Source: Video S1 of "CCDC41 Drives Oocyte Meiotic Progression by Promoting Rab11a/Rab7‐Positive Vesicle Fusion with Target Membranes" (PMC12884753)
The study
The authors lower CCDC41 in fully grown mouse oocytes by injecting a morpholino (MO, an antisense oligonucleotide that blocks production of the protein), mature the oocytes in culture, and examine meiosis and vesicle behaviour. CCDC41 is otherwise known from centriole appendages and cilium assembly.

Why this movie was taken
To follow Rab11a-positive vesicles in living oocytes. All oocytes express mCherry-tagged Rab11a (red), a vesicle marker; no other channel is shown. Three oocytes are shown in separate panels: A (top left), control MO; B (top right), Ccdc41 MO; C (bottom), Ccdc41 MO plus myc-Ccdc41 cRNA, which supplies CCDC41 again. The matching figure uses maximum projections across the equatorial region. The supplement says continuous in vitro culture "at 6 - 8 h"; whether this is a time window or a duration is unclear. No clock is printed and the frame interval is not given. Scale bar stated as 20 µm.

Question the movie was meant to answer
Where are the Rab11a-labelled vesicles, how do they behave over time, and does this differ between the three treatments?

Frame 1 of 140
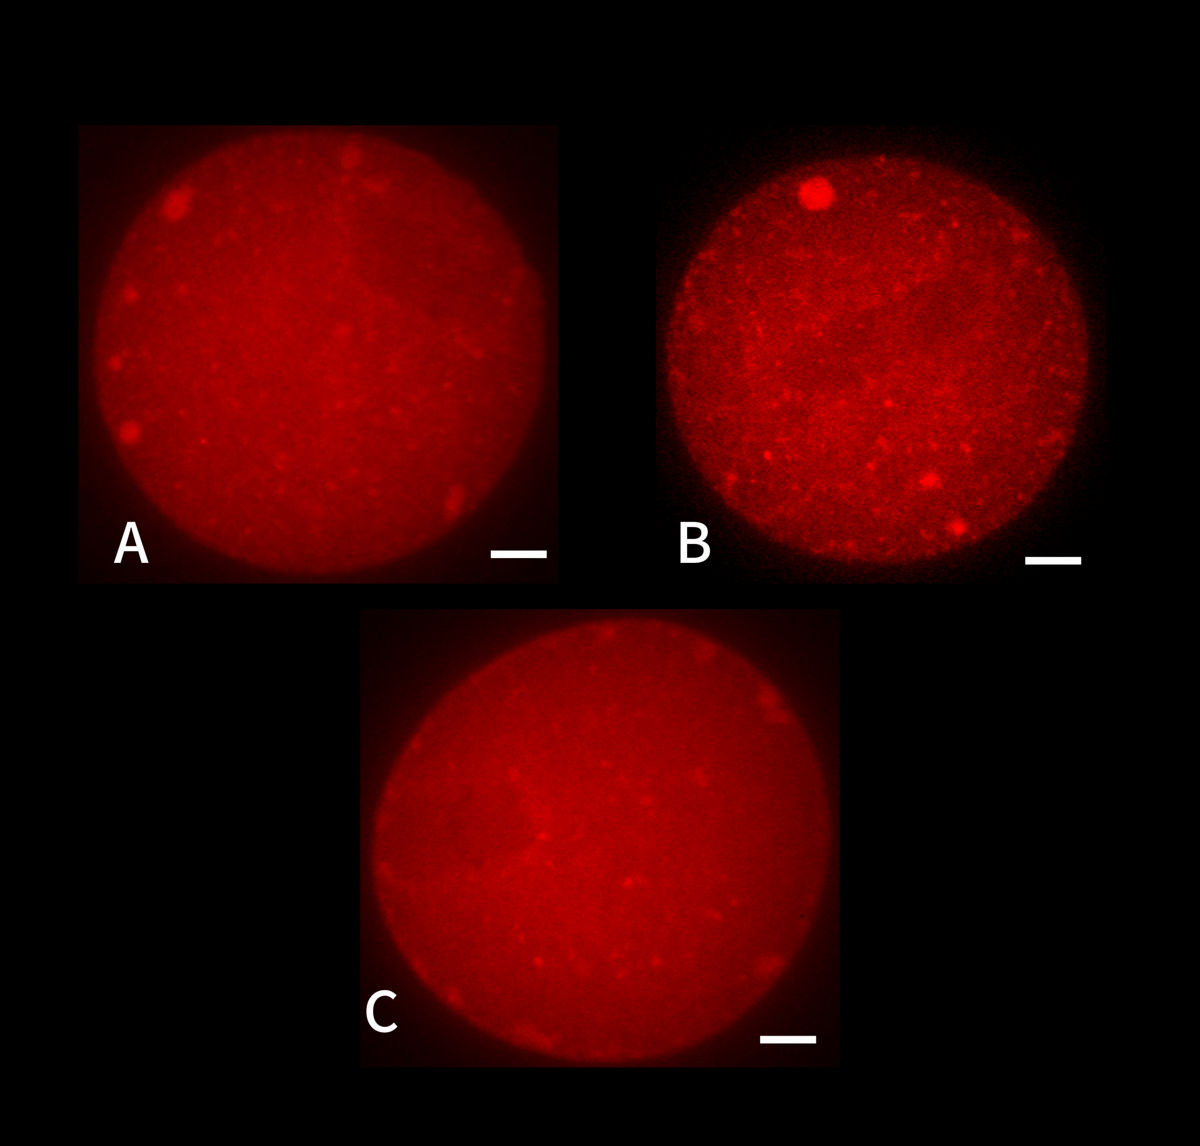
Each panel shows a single fully grown mouse oocyte, a cell that builds its meiotic spindle without centrioles, so a centriole-appendage protein such as CCDC41 must do some other job here. Rab11a is a small GTPase of recycling endosomes. In earlier mouse oocyte work, Rab11a vesicles carried the actin nucleators Spire and Formin-2, organised a cytoplasmic actin network, and travelled outward along it with myosin Vb. That network helps move the spindle to the cortex so that the division is highly unequal. The experiment asks whether the vesicles' distribution and movement depend on CCDC41, and whether resupplying it restores them.

All three oocytes are round, with no polar body visible. mCherry-Rab11a marks small scattered vesicles over a diffuse haze, probably unbound cytosolic protein plus out-of-focus vesicles, along with a few larger bodies, mostly near the cortex, that are probably vesicle clusters. The knockdown oocyte seems to have more distinct puncta, many lining its periphery, but its lower haze could exaggerate this. Control and rescue each contain a dimmer off-centre region, and the knockdown a fainter one; these may be spindle areas, though no DNA or tubulin is labelled. Movement cannot be judged yet. At the stated 20 µm bar the cells would span about 160 µm, twice the usual size, so distances are uncertain.

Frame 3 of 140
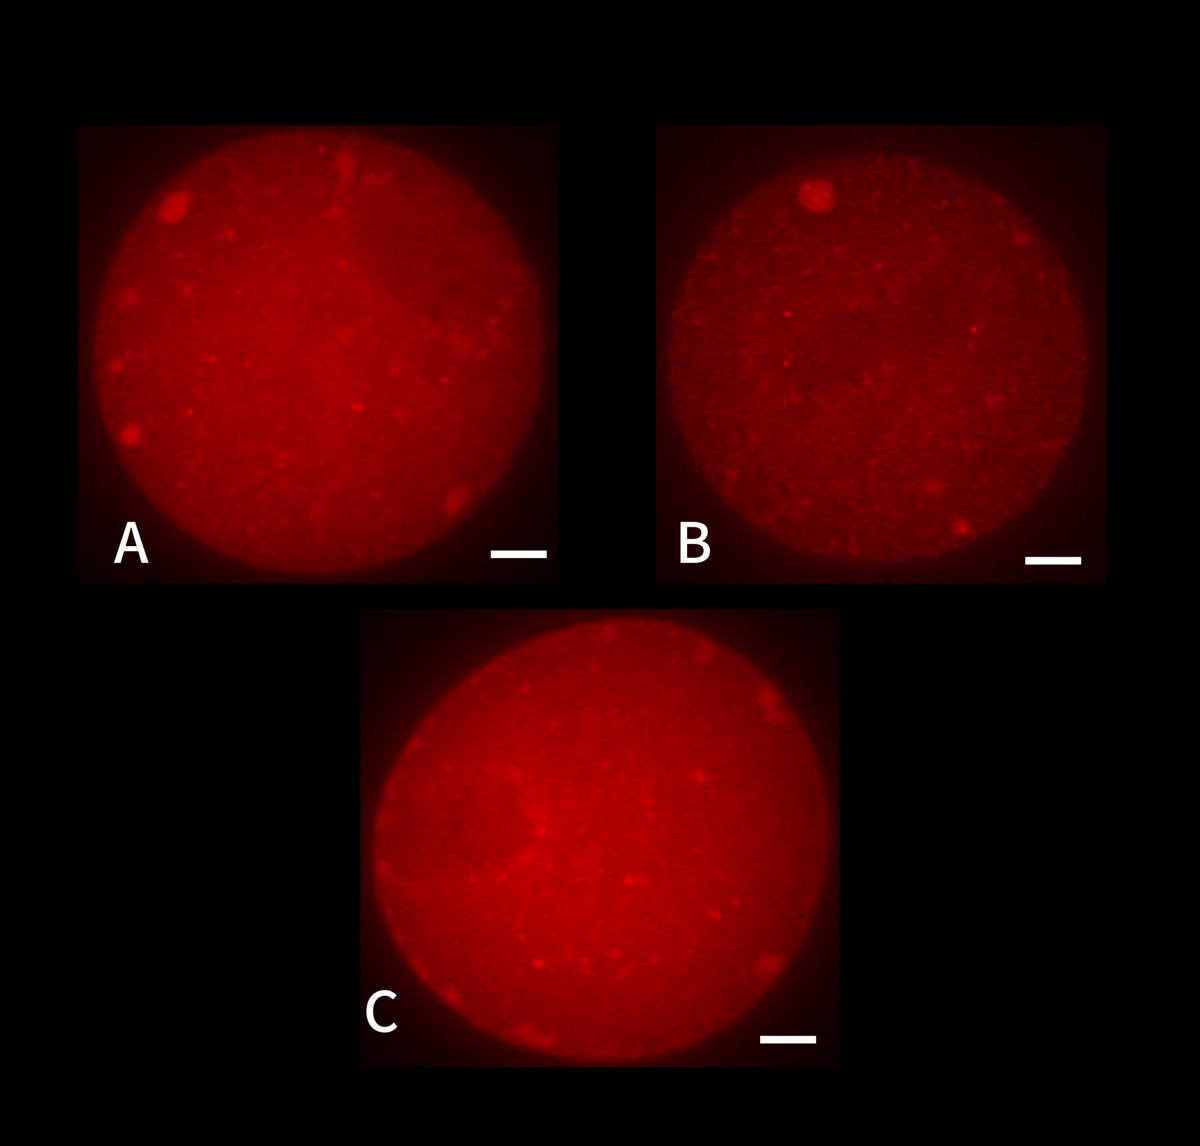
Small Rab11a vesicles turn over quickly in all three oocytes, while the larger cortical bodies stay almost in place. In the control, several sharp puncta appear in the interior and others are lost. The knockdown likewise shows a few new bright interior puncta, but many of the rescue's brighter puncta keep their positions. The small vesicles are probably carried by myosin or stirred by cytoplasmic actin, or they drift through focus; new puncta cannot be matched confidently to old ones, so direction and speed remain unknown. The larger bodies are probably clusters that are too big or too tethered to move as readily.

The knockdown's sudden dimming, with a brighter background outside the cell, is a display change rather than Rab11a loss. Even after it, the knockdown shows several times as many puncta standing clear of its haze as either other oocyte, most densely just under the cortex, so its punctate look is not only a contrast effect; a thinner cytosolic haze or sharper focus could still exaggerate it. With less saturation, its large body looks internally uneven, which supports a vesicle cluster. The dim off-centre regions in control and rescue persist without clear displacement.

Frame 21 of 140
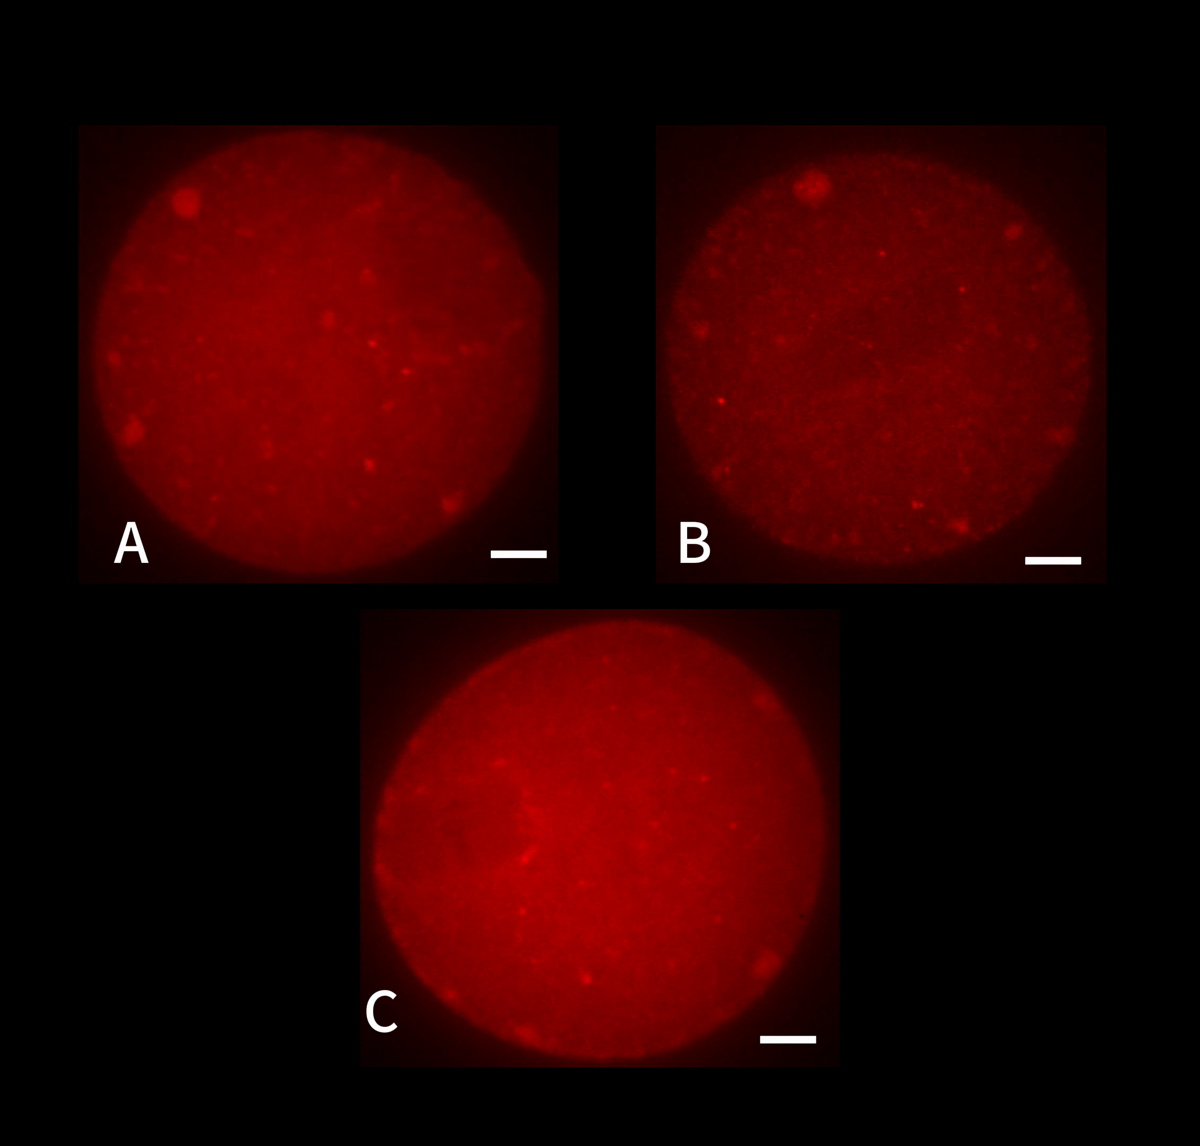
Small Rab11a vesicles keep moving in all three oocytes, so losing CCDC41 has not halted vesicle traffic here. Knockdown and control replace most of their puncta from one recorded image to the next, while the knockdown's cortical bodies persist with only small shifts. The rescue's puncta also rearrange over this longer interval, but far more slowly: about four in five still hold their place from one image to the next, against about a quarter in the other two. Its vesicles may be more tethered, or its panel may be recorded at a shorter interval. Individual vesicles still cannot be followed well enough to tell outward transport from stirring or focus drift.

The Rab11a-poor regions differ too. The rescue's lies beside the cortex, with vesicles repeatedly collecting along its inward edge and a faint, ragged darker line across it; the control's is a long area lying parallel to the cortex, and a loose row of puncta now runs along its border to the cortex. The knockdown's is an elongated, more central band about two fifths of the cell's diameter long, pinched near its middle in the earlier frames. That shape fits a spindle seen from the side better than an intact nucleus. If so, it has not migrated, perhaps because the vesicle-actin system is weakened, but a different stage could explain this. None has clearly moved.

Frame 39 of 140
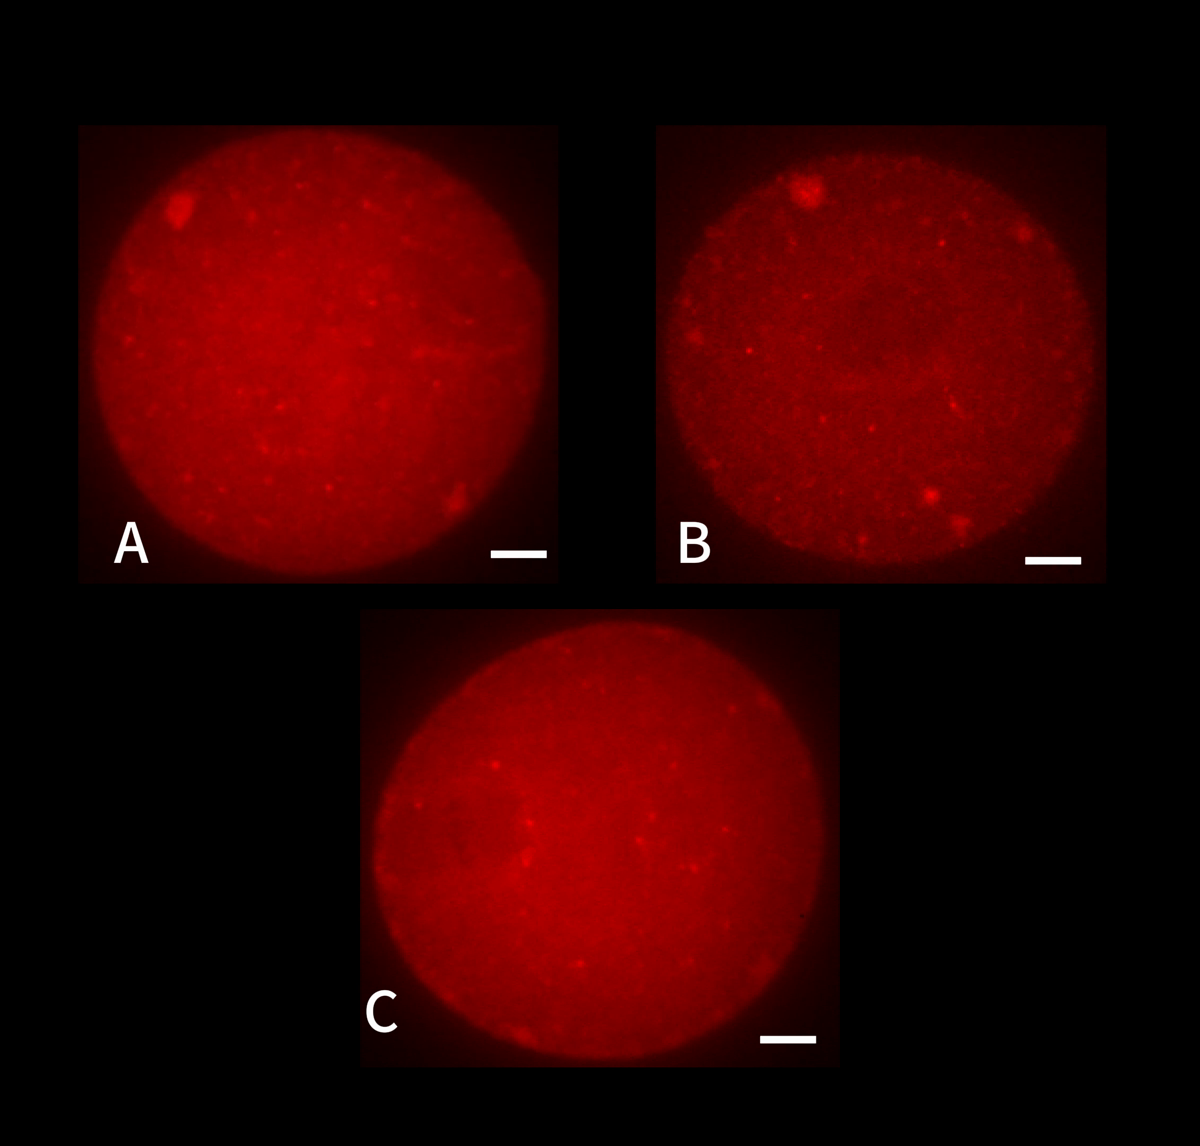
The larger Rab11a bodies now prove dynamic in all three oocytes, so my earlier picture of them as lasting, nearly fixed structures holds only over short intervals. The control's largest changes from round to elongated, while a smaller cortical body fades out. The knockdown gains a new body just inside the cortex, which persists and brightens, as another near the cortex fades; one of the rescue's also weakens. Vesicles probably join and leave these clusters, although whole bodies drifting through focus would look similar. Any such exchange evidently continues without normal CCDC41. Small puncta keep turning over in all three.

The control's row of vesicles still reaches the cortex, and puncta still line the inward edge of the rescue's cortical Rab11a-poor region. The knockdown's stays central but shortens steadily, from nearly two fifths of the cell's diameter to under a third, and loses its pinch, with faint vesicles along one edge. If it is a spindle, it is probably tilting toward the line of sight, or shortening, without reaching the cortex; a focal shift is also possible.

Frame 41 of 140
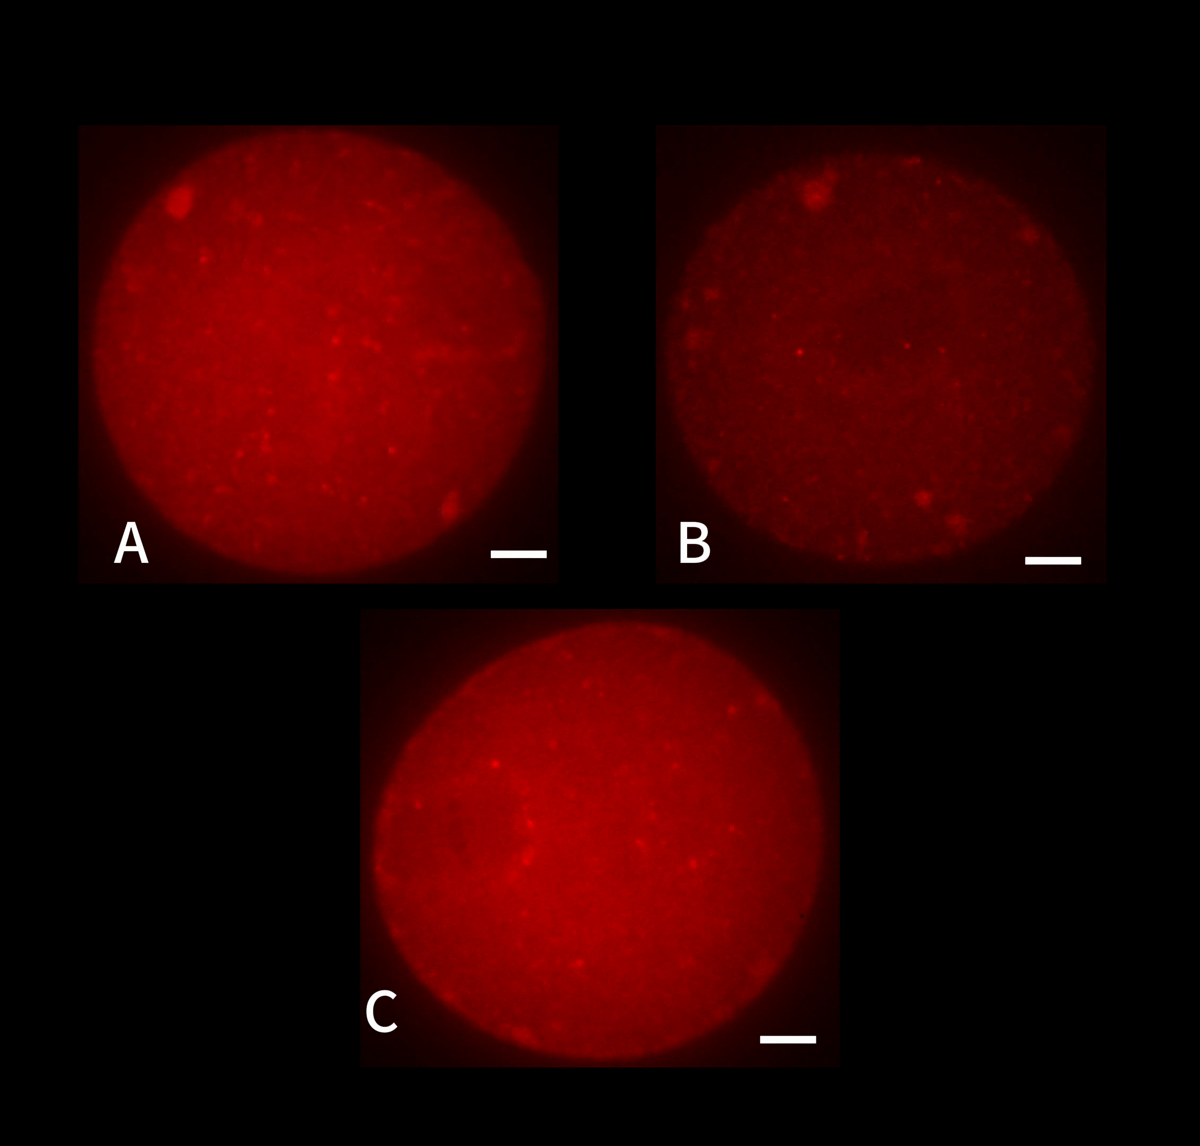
Rab11a vesicles differ in how long they hold position. In the rescue, most bright puncta, including those along the inward edge of the Rab11a-poor region, stay almost in place, whereas the control and knockdown replace many of theirs over the same number of frames. The rescue's vesicles may be tethered or carried more slowly, but the panels may also differ in frame interval or focal stability.

In the knockdown, most interior puncta are lost within one frame; then two sharp ones, one of them bordering the central Rab11a-poor region, barely move into the next. This suggests pauses or local confinement between movements, or passage through focus. The knockdown's overall fading also dims the surrounding background, so it does not show Rab11a loss. The larger bodies and the control's row persist, and no Rab11a-poor region clearly migrates.

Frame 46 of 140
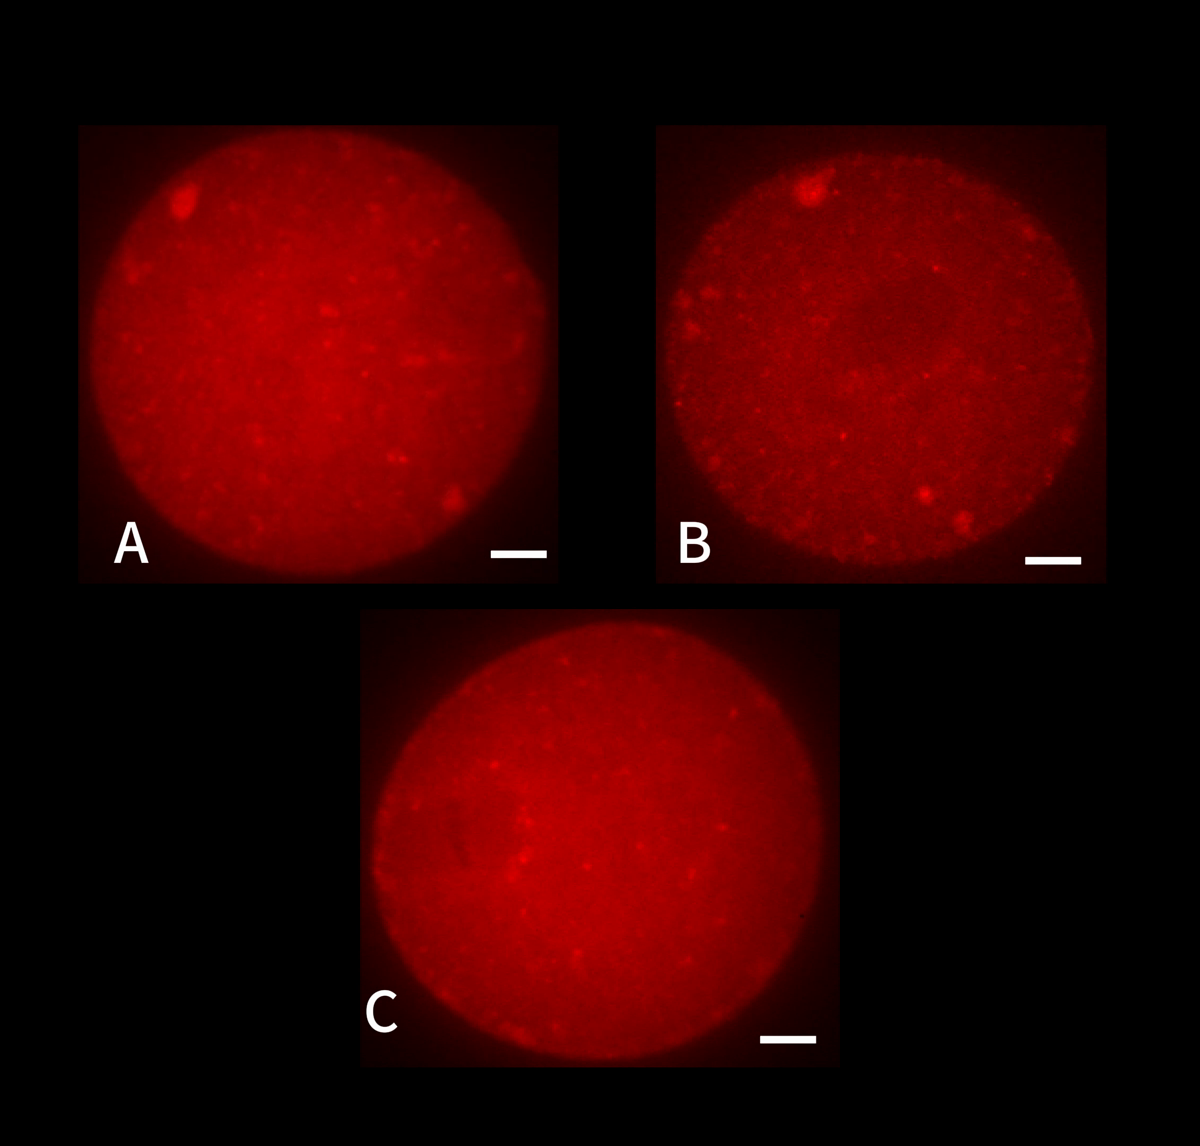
The rescue oocyte now gives better evidence that its Rab11a-poor region is a meiotic spindle. The darker line across the region, ragged and bent in earlier frames, has become a nearly straight, thin bar a little nearer the vesicle-lined inward edge than the cortex, as expected if chromosomes that exclude Rab11a are aligning into a plate. The plate could instead have turned edge-on. If so, the spindle points toward the cortex and the vesicles gather around its inner pole, though without DNA or tubulin labels this is an inference.

One knockdown vesicle can be followed: it creeps, holds nearly still over the central Rab11a-poor region, then shifts toward the region's far side and looks elongated. A similar punctum at that border next is probably the same vesicle after a larger step. Pausing then running suggests intermittent motor transport without normal CCDC41, although stirring could also move it. Projection may place it above or below a spindle.

The rescue's puncta remain steadier than the control's. The knockdown's late brightening includes its surroundings, so it does not show Rab11a recruitment, and its region stays central.

